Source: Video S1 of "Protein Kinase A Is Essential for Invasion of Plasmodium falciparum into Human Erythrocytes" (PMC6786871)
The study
The authors made P. falciparum parasites in which the gene for the catalytic subunit of protein kinase A (PfPKAc) is flanked by loxP sites and can be cut out by rapamycin-activated Cre (DiCre). They compare rapamycin-treated parasites with solvent-treated (DMSO) controls during the blood stage.

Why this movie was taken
It is the control for the live-imaging experiments. NF54 PfPKAc:loxP parasites were treated with DMSO from the ring stage, so the gene is not excised. Late schizonts (red cells carrying mature parasites) were purified, added to fresh human erythrocytes and filmed at 37°C. Single bright-field view, greyscale, no fluorescent marker. The printed clock runs from 00:00 to 00:36, read as minutes:seconds; 73 frames, so about 0.5 s apart. No scale bar is visible in the frames shown. It is unsure whether the bursting schizont lies within this small field.

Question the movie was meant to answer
How do control parasites and the surrounding erythrocytes behave around the time of parasite release, and what happens to merozoites that meet an erythrocyte?

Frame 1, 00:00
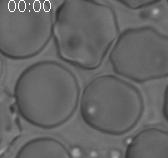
This system is a blood-stage malaria parasite passing from one red cell to the next. A mature schizont ruptures and frees its merozoites, about 1–2 µm long, which normally stay invasive for only minutes. In other recordings, a merozoite touches an erythrocyte, dents and wraps its membrane, turns its apex inward, forms a tight junction through AMA1 and RON proteins, and enters within tens of seconds; the host cell often crenates afterward. Earlier work linked PKA to phosphorylation of the AMA1 tail, so the study asks which step needs PfPKAc. These DMSO-treated parasites keep the gene and set the normal baseline.

No intact, pigment-filled schizont is in view, yet small refractile bodies of merozoite size already lie between the erythrocytes, so release has probably happened nearby. One lies over or against the central erythrocyte, and another touches the rim of a neighbour; a single focal plane cannot show whether either is attached or inside. Most erythrocytes are smooth and rounded, while the upper one is angular with shaded patches, which could mean parasite contact, early crenation or simply crowding. The irregular strands and dark body beside the left erythrocyte may be remnants of a ruptured host cell, but that is a guess.

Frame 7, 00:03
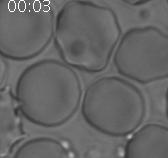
The free merozoites are still in the encounter phase, and several now rest against erythrocyte surfaces. Merozoites swim poorly in suspension, so first contact is probably made by diffusion and fluid movement, then held by weak surface adhesion. The one at the rim of the lower erythrocyte shifts within about two seconds into the cleft between that cell and the central one, and stays there touching both. Two others now sit along the rim of the lower-left cell, and another lies against the cell opposite. None of these hosts shows a deep dent or wrapping, so contact has not visibly progressed to the actomyosin-driven deformation described elsewhere.

The body over the central erythrocyte fades between 00:01 and 00:02 without deforming the cell, so it was more likely passing above or below than stably attached or invading; entry cannot be strictly excluded in one focal plane. The angular upper erythrocyte keeps its shaded patch and shifts only slightly, leaving its cause unresolved.

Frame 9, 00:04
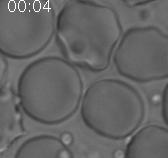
The upper erythrocyte is changing shape because a neighbour is probably pushing on it. Over about two seconds the left erythrocyte shifts toward it by roughly a tenth of its own diameter, and by 00:04 the two rims touch along the upper cell's lower-left margin. That margin folds inward most at just this moment, making a raised ridge beside the shaded patch. Red cells are soft enough to buckle under such contact, so crowding explains the fold without a parasite. No merozoite is resolved at the fold, and the patch was there before it. The patch could still be a membrane dimple, an intracellular parasite or one lying out of focus.

The other merozoites remain at the contact stage. One stays in the cleft between two erythrocytes, and the lower-left pair shifts along its host, one now overlapping the rim, without denting it. Another comes into view in the fluid beside the central cell, probably drifting into the focal plane.

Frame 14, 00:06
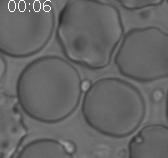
The lower-right erythrocyte is now deforming around a merozoite, the clearest step beyond contact so far. The parasite that had been held in the cleft against the central cell stays there until about 00:05. Within roughly a second, the erythrocyte's rim then buckles into a sharp notch and folds around it, so the merozoite now lies inside the cell's outline. The central cell stays smooth, so the parasite has engaged one host only. The speed and tight localisation fit adhesin-driven wrapping powered by the merozoite's actomyosin motor, but apical orientation, a tight junction and entry cannot be resolved.

On the lower-left erythrocyte, one merozoite is no longer separately visible and the other ends beside a bright streak along the rim, perhaps a membrane fold or overlapping parasites. Another merozoite arrives between the left and central cells and touches them without denting either. The upper erythrocyte's folds partly relax as the left cell eases away from it, as expected of a passive dent from crowding, while its patch persists.

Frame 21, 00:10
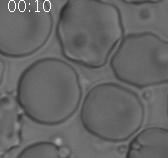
The lower-right erythrocyte stays deformed by the merozoite at its rim, so the parasite is holding the host membrane rather than brushing past. The parasite remains at the notch for about four seconds, and the pull comes in bouts: a short crease runs from it into the cell at 00:08, fades within half a second, and returns by 00:10. This fits adhesin-driven wrapping under varying actomyosin force. No narrowing of the parasite marks a tight junction, so entry remains unproven.

The merozoite between the left and central cells dims after 00:09 but stays in place, so it probably shifts in depth while still held; neither cell is deeply dented. A refractile body appears over the right erythrocyte's face beside a shaded zone, but whether it touches is unclear. The merozoite that drifted in beside the central cell settles between that cell and the right one and dims by 00:10.

The lower-left bright streak now separates into two bodies, so overlapping parasites explain it better than a membrane fold. The strands at the far left keep a continuous scalloped edge enclosing dark spots, suggesting a crenated erythrocyte rather than debris. Invasion could have caused this, but its earlier history is unseen.

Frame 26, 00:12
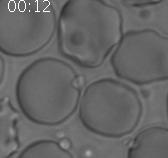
The left erythrocyte is now being deformed by the merozoite on the side facing the central cell. The rim begins to dent just after 00:10, deepens into a cup around the parasite by 00:11, slackens within about half a second, then indents again. By 00:12 the parasite straddles the cell's outline. Such quick push and release fits surface adhesins pulled by the actomyosin motor against an elastic red-cell skeleton, although the parasite moving in depth could exaggerate the cycle.

The lower-right erythrocyte's crease disappears, and for about a second its merozoite lies as a round body just inside the outline. By 00:12 the rim is notched again with a small body at its edge, so the brief inward position came from wrapping or overlap rather than lasting entry. A second small body is now visible in the cleft at the same time, and the central cell's facing rim dents briefly against it at 00:11. The two hosts at this cleft are therefore probably engaged by different parasites. The right erythrocyte's refractile body fades from view, leaving an invasion attempt there unsupported.

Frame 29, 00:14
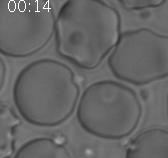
The merozoite on the left erythrocyte keeps hold of its host but does not enter. Having straddled the outline, the parasite sits just outside the rim at 00:13 as the cup shallows. It then nearly fades from focus, and by 00:14 the membrane is notched again at the same spot with the parasite still outside. Repeated denting at one site suggests the adhesins keep their grip while actomyosin force, or the parasite's orientation, varies. A merozoite that has formed a tight junction would be expected to move steadily inward, so this one is probably still before that step.

The lower-right host also keeps a blunted, notched rim with small bodies against it, again without visible entry. On the lower-left cell, one merozoite stays at the rim while its neighbour dims, causing little denting. A faint ring appears over the central cell's smooth face, perhaps a merozoite above or below focus; contact is unproven. The upper erythrocyte's patch persists as its lower margin becomes more pointed, leaving its cause open.

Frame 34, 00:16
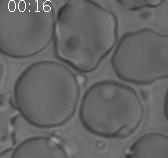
The central erythrocyte is now being deformed by a merozoite in the cleft it shares with the lower-right cell. Its rim notches around the parasite at 00:15, nearly recovers half a second later, then folds inward by 00:16, leaving a short crease and a small body within its outline. The lower-right host is rounder but still has its own body at the rim. Both bodies are visible together just before the notch forms, so a second parasite is acting here rather than the first one changing hosts.

The left erythrocyte shows its strongest pull so far: at 00:15 the parasite lies inside the outline with a crease running into the cell. Within a second it is back at the rim and the membrane is smooth. The elastic recovery shows that this pull was not itself entry. A quiet spell after strong deformation is also how the resting step before entry looks in other recordings [PMC4344246], so the parasite may be settling rather than letting go.

The ring over the central cell's upper face wanders by about a parasite length, so attachment there is unproven. The upper erythrocyte barely changes.

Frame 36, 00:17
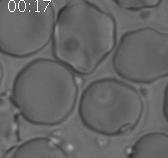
The central erythrocyte keeps wrapping the merozoite in the cleft. The long crease of 00:16 breaks up half a second later, then re-forms by 00:17 as a shorter, hooked lip curling around the parasite, which stays within the host's outline. The membrane is therefore being reshaped around a held parasite. Sustained adhesin grip with actomyosin pulling, perhaps while the parasite turns its apex inward, would explain this. The parasite has not clearly moved deeper, so junction formation and entry remain unproven.

On the left erythrocyte, the merozoite stays pinned at one point of a slightly flattened rim, with no new deep pull. Its visible part becomes smaller and about a third less bright over this second. It could be sinking out of focus, or starting to slip into the host after its brief rest. The lower-right host also keeps its rim-bound parasite without entry.

The ring on the central cell's upper face shifts inward by roughly a parasite length, so this merozoite may be rolling or sliding over the surface, or drifting just above it.

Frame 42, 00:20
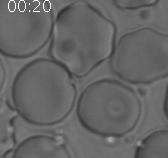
The left erythrocyte's merozoite now appears to be passing into its host. Held at one point on the rim, its visible part keeps shrinking: by 00:18 it has lost half the area and over half the brightness it had at 00:16. By 00:19 only a remnant fills a narrow break in the outline, and at 00:20 the break remains with thickened edges. Earlier pulls folded the membrane and sprang back within a second. This slow, one-way loss without recoil fits movement through a tight junction, driven by the actomyosin motor. The junction itself is not visible, the upper cell's pointed margin crowds the spot, and sinking out of focus remains an alternative.

The central erythrocyte loses its wrap around the cleft merozoite. The hooked lip shrinks to a shallow notch by 00:18, and the parasite briefly overlaps the rim at 00:19 before the membrane rounds up. A faint body just outside is probably the released parasite. Another merozoite, drifting in the fluid below, reaches the smoothed rim by 00:20 without denting it.

The ring moves toward the middle of the central cell, leaving attachment unresolved. The lower-right parasite shifts together with its host's rim, supporting attachment.

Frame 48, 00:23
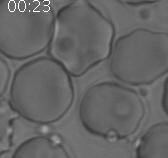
The left erythrocyte closes over the site where its merozoite vanished, which makes completed entry the likeliest reading. The break in the rim narrows through 00:22 and is sealed by 00:23, and no parasite reappears outside. From the end of the resting phase near 00:16, the process took about six to seven seconds, somewhat quicker than the 10–11 seconds averaged elsewhere [PMC4344246]. Resealing behind the parasite would explain the smooth outline, but no separate body is resolved inside, so loss from focus with simple recoil cannot be excluded.

The merozoite beneath the central erythrocyte stays outside until 00:22, appears inside the outline within half a second, and straddles the rim by 00:23. Such a fast crossing suits membrane wrapping, or the parasite slipping over or under the edge, better than junction-driven entry. The lower-right host buckles again: its rim is ragged from 00:21 to about 00:23, and a body then sits at the edge, so that parasite still appears able to pull.

The parasite over the central cell's face wanders back and forth with changing depth, which argues against firm attachment. Near the lower-left cell, one merozoite separates from its neighbour and reaches the gap beneath the left erythrocyte without denting it.

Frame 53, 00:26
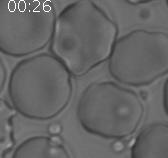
The central erythrocyte loses its second merozoite: the parasite that had straddled its lower rim does not invade. It overlaps the edge until about 00:24, slips along it toward the lower-right cell, and by 00:26 lies clear of a smooth, rounded membrane. Sideways movement without a lasting dent fits weak, reversible surface adhesion, and makes slipping over or under the edge likelier than wrapping for the earlier overlap.

The merozoite beneath the left erythrocyte makes a similarly brief encounter. It closes on the rim by 00:24 without indenting it, then drifts back toward the lower-left cell. Another body comes into focus over that cell's face, but its depth is unknown. The left erythrocyte's rim shows a small kink close to the place where its merozoite vanished, beside the upper cell. It may be a trace of the probable entry or simply pressure from the neighbour, and no parasite is seen outside it.

The parasite over the central cell's face wanders toward the edge and returns, so either loose tethering or thermal motion remains possible. The lower-right parasite still holds its place at the rim, without visible entry.

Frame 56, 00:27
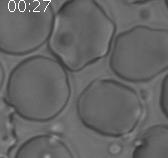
The lower-right erythrocyte is being deformed again by the merozoite at its rim, showing that a long-attached parasite can still pull. At 00:26 the parasite is a bright, elongated body against a nearly smooth edge; within about a second a shaded hollow forms beside it, and by 00:27 the membrane is notched around it. This fits another bout of adhesin grip and actomyosin force after an apparent lull. The parasite remains at the edge, so entry is not shown, and repeated reversals at this site make it too early to infer a tight junction.

The parasite over the central erythrocyte's face holds its place briefly, then moves quickly to the rim by 00:27. There it overlaps the outline without a deep dent, as expected of a merozoite loosely held on, or drifting close to, the outer surface rather than inside the cell. Below, the released merozoite stays free. The left erythrocyte's small kink softens, and nothing re-emerges there, consistent with a membrane that has resealed.

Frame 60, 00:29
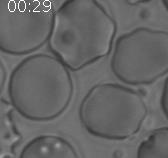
The lower-left erythrocyte now has two merozoites over its face, but nothing shows that either has entered. One lay across the rim at 00:27 and appears within the outline half a second later, leaving no lasting dent; the other moves nearer the rim, and the pair then stays close together to 00:29. Such quick relocation suits parasites sliding onto the upper or lower surface better than junction-driven invasion. A third merozoite briefly nears the left erythrocyte, returns toward this cell, then fades from focus.

The lower-right host stays notched, but its parasite is bright only until 00:28 and then cannot be distinguished within the shaded hollow. Depth change, release or concealment by the membrane fold could each explain this, so its disappearance does not establish entry.

The parasite at the central erythrocyte's rim fades too, with only a faint ring just outside, consistent with loose contact ending. This cell's upper rim now abuts the dark body that settled beside it around 00:10. That body has kept its place while the cells shifted, so it is probably a merozoite stuck to the glass rather than a new contact.

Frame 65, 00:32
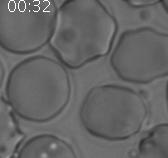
The lower-right erythrocyte is being pulled hard again at its old contact site. Around 00:30 its notch becomes a broad dark fold with creases radiating into the cell. Within half a second the creases ease, but the rim stays ragged, and by 00:32 a small rounded body lies just within the outline. The parasite therefore probably never left, and the fold may have hidden it at 00:29. Adhesin grip under renewed actomyosin force would explain this. Wrapping could also place the body within the outline, so a tight junction or entry is still not shown.

The central erythrocyte loses its angular edge and rounds up. A body flashes bright at its rim at 00:31, then sits outside in the gap facing the lower-right host, which suggests weak contact. The dark body at its upper rim does not move with the cells, as expected if it is stuck to the glass.

The two merozoites over the lower-left cell keep changing spacing, consistent with loose surface movement rather than fixed attachment. The upper erythrocyte's patch persists as its pointed margin softens.

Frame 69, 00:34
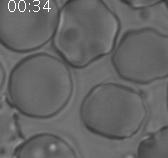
The lower-right erythrocyte relaxes again after its last hard pull. Its ragged rim still carries a dark notch just after 00:32, but about a second later the edge is much smoother. The small body that lay within the outline is no longer distinct, and by 00:34 only a bright, elongated streak lies along the rim. This weakens the case for entry: adhesin grip or actomyosin force probably eased and the red-cell skeleton sprang back, although a parasite hidden by depth cannot be excluded.

The central erythrocyte shows a faint pale patch about the size of a merozoite just inside its rim beside the cleft, near where bodies had been touching it. An internalised parasite is possible, but one lying above or below the cell would look the same. The dark body at its upper rim has still not moved, so the slight corner there probably comes from the cell resting against it.

Over the lower-left cell, one merozoite stays sharp while the other blurs, and another passes briefly beside the rim, so these parasites remain loosely associated. The crenated cell at the far left keeps its scalloped edge throughout, unlike the quickly reversed dents elsewhere.

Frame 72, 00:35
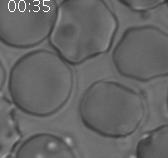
The lower-left erythrocyte has a merozoite at its rim that adheres without pulling. Around 00:34 a blurred body lies just within the outline. Half a second later a sharp one sits across the rim, and by 00:35 it rests just outside an undented edge. If this is one parasite, its quick outward move means it was over the cell's surface rather than inside it, though a new arrival coming into focus is possible. Its neighbour stays over the face.

The lower-right host keeps a refractile body at its rim beside a shaded hollow, so some grip probably remains, but no new strong wrap forms. The central cell keeps the faint pale patch inside its rim near the cleft, with no dent beside it.

The upper erythrocyte keeps its patch and angular outline. The patch travels with the cell and has not changed over some 35 seconds, so a fixed membrane dimple or a parasite already inside is likelier than an attack in progress.

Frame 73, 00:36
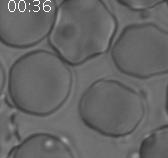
The lower-right erythrocyte relaxes further as the movie ends. Its shaded hollow pales, the refractile body at the rim dims, and a second small body brightens in the fluid just outside it. Weakening grip with elastic recovery would explain this, and neither body can be followed into the cell.

The two sharp merozoites on the lower-left cell keep nearly the same positions on their host as it shifts slightly. Over this second they look held by surface adhesion, but they cause no dent. The left erythrocyte remains smooth, with no crenation some 13 seconds after the probable entry; echinocytosis elsewhere begins about 31–38 seconds after entry [PMC4344246], so its absence here is not evidence against invasion. The crenated far-left cell still has an irregular, segmented edge.

Across these 36 seconds, the PfPKAc-positive control merozoites repeatedly touched erythrocytes, several appeared to deform them, and one probably entered the left cell. Schizont rupture lies outside this record, and the tight junction and the parasite inside its host were not resolved. Confirming infection needs a longer recording.

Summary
Malaria merozoites must grip an erythrocyte, turn their apex toward it, form a tight junction and enter within minutes of release. Here, free PfPKAc-positive merozoites already lie among the erythrocytes at 00:00. The lower-right erythrocyte folds around one by 00:06, then eases and buckles repeatedly until its hollow pales at 00:36. The central erythrocyte wraps another at 00:15–00:19 and rounds up as it is released. The left erythrocyte gives the fullest sequence: a merozoite arrives by 00:05, dents the rim from about 00:10, pulls hardest at 00:15, then rests. From 00:16 its visible part shrinks steadily at one fixed point, leaving a narrow break in the rim at 00:19–00:22 that is sealed by 00:23. This is probably an invasion. Adhesin grip under intermittent actomyosin force, against an elastic red-cell skeleton, probably explains the reversible dents. Other merozoites touch hosts without denting them, as on the lower-left cell at 00:29–00:36. The dark body beside the central cell's upper rim stays put from 00:10 while cells move past, so it is probably stuck to the glass.

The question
The movie answers this partly. Schizont rupture is not visible, so behaviour at release is unanswered. Merozoites that meet erythrocytes touch them weakly, deform them and let go, or, in the left cell, probably enter. About 11 seconds pass there between first contact and the start of shrinkage, followed by six to seven seconds of apparent entry; published averages are 9–13 and 10–11 seconds [PMC4344246]. The tight junction and the parasite inside are not resolved, and sinking out of focus is the main alternative. No crenation follows by 00:36, but the record ends before it would be expected. Without PfPKAc-deleted parasites to compare, these frames cannot show which step needs PKA; in independent work, deleted merozoites still deformed erythrocytes but did not invade [PMC6530879].

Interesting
1. Reversible pulls and the probable entry look different: pulls recoil in about a second or less, whereas the left-cell parasite shrinks one way for seconds without recoil (00:16–00:22). I am fairly confident of this contrast, moderately so that it marks entry. Test with fast three-dimensional imaging of labelled merozoites and host membrane, with and without cytochalasin D.

2. The lower-right host is deformed strongly for some 30 seconds without clear entry, while the left host's parasite settles after about five seconds of pulling. Apical alignment, receptor levels, membrane tension or parasite fitness could explain this. Confidence is low, with so few cells. Test by imaging apical calcium signals and measuring membrane flicker and receptor staining per host.

3. The upper erythrocyte's dark patch moves with the cell from 00:00 to 00:36, the far-left cell stays crenated, and a faint pale patch lies inside the central cell's rim near the cleft after 00:32. The dark patch could be a parasite or a dimple, the crenation could follow earlier invasion, and the pale patch could be a second entry or a body out of focus. All are guesses. Test with DNA dye and recording from before egress until ring stage.

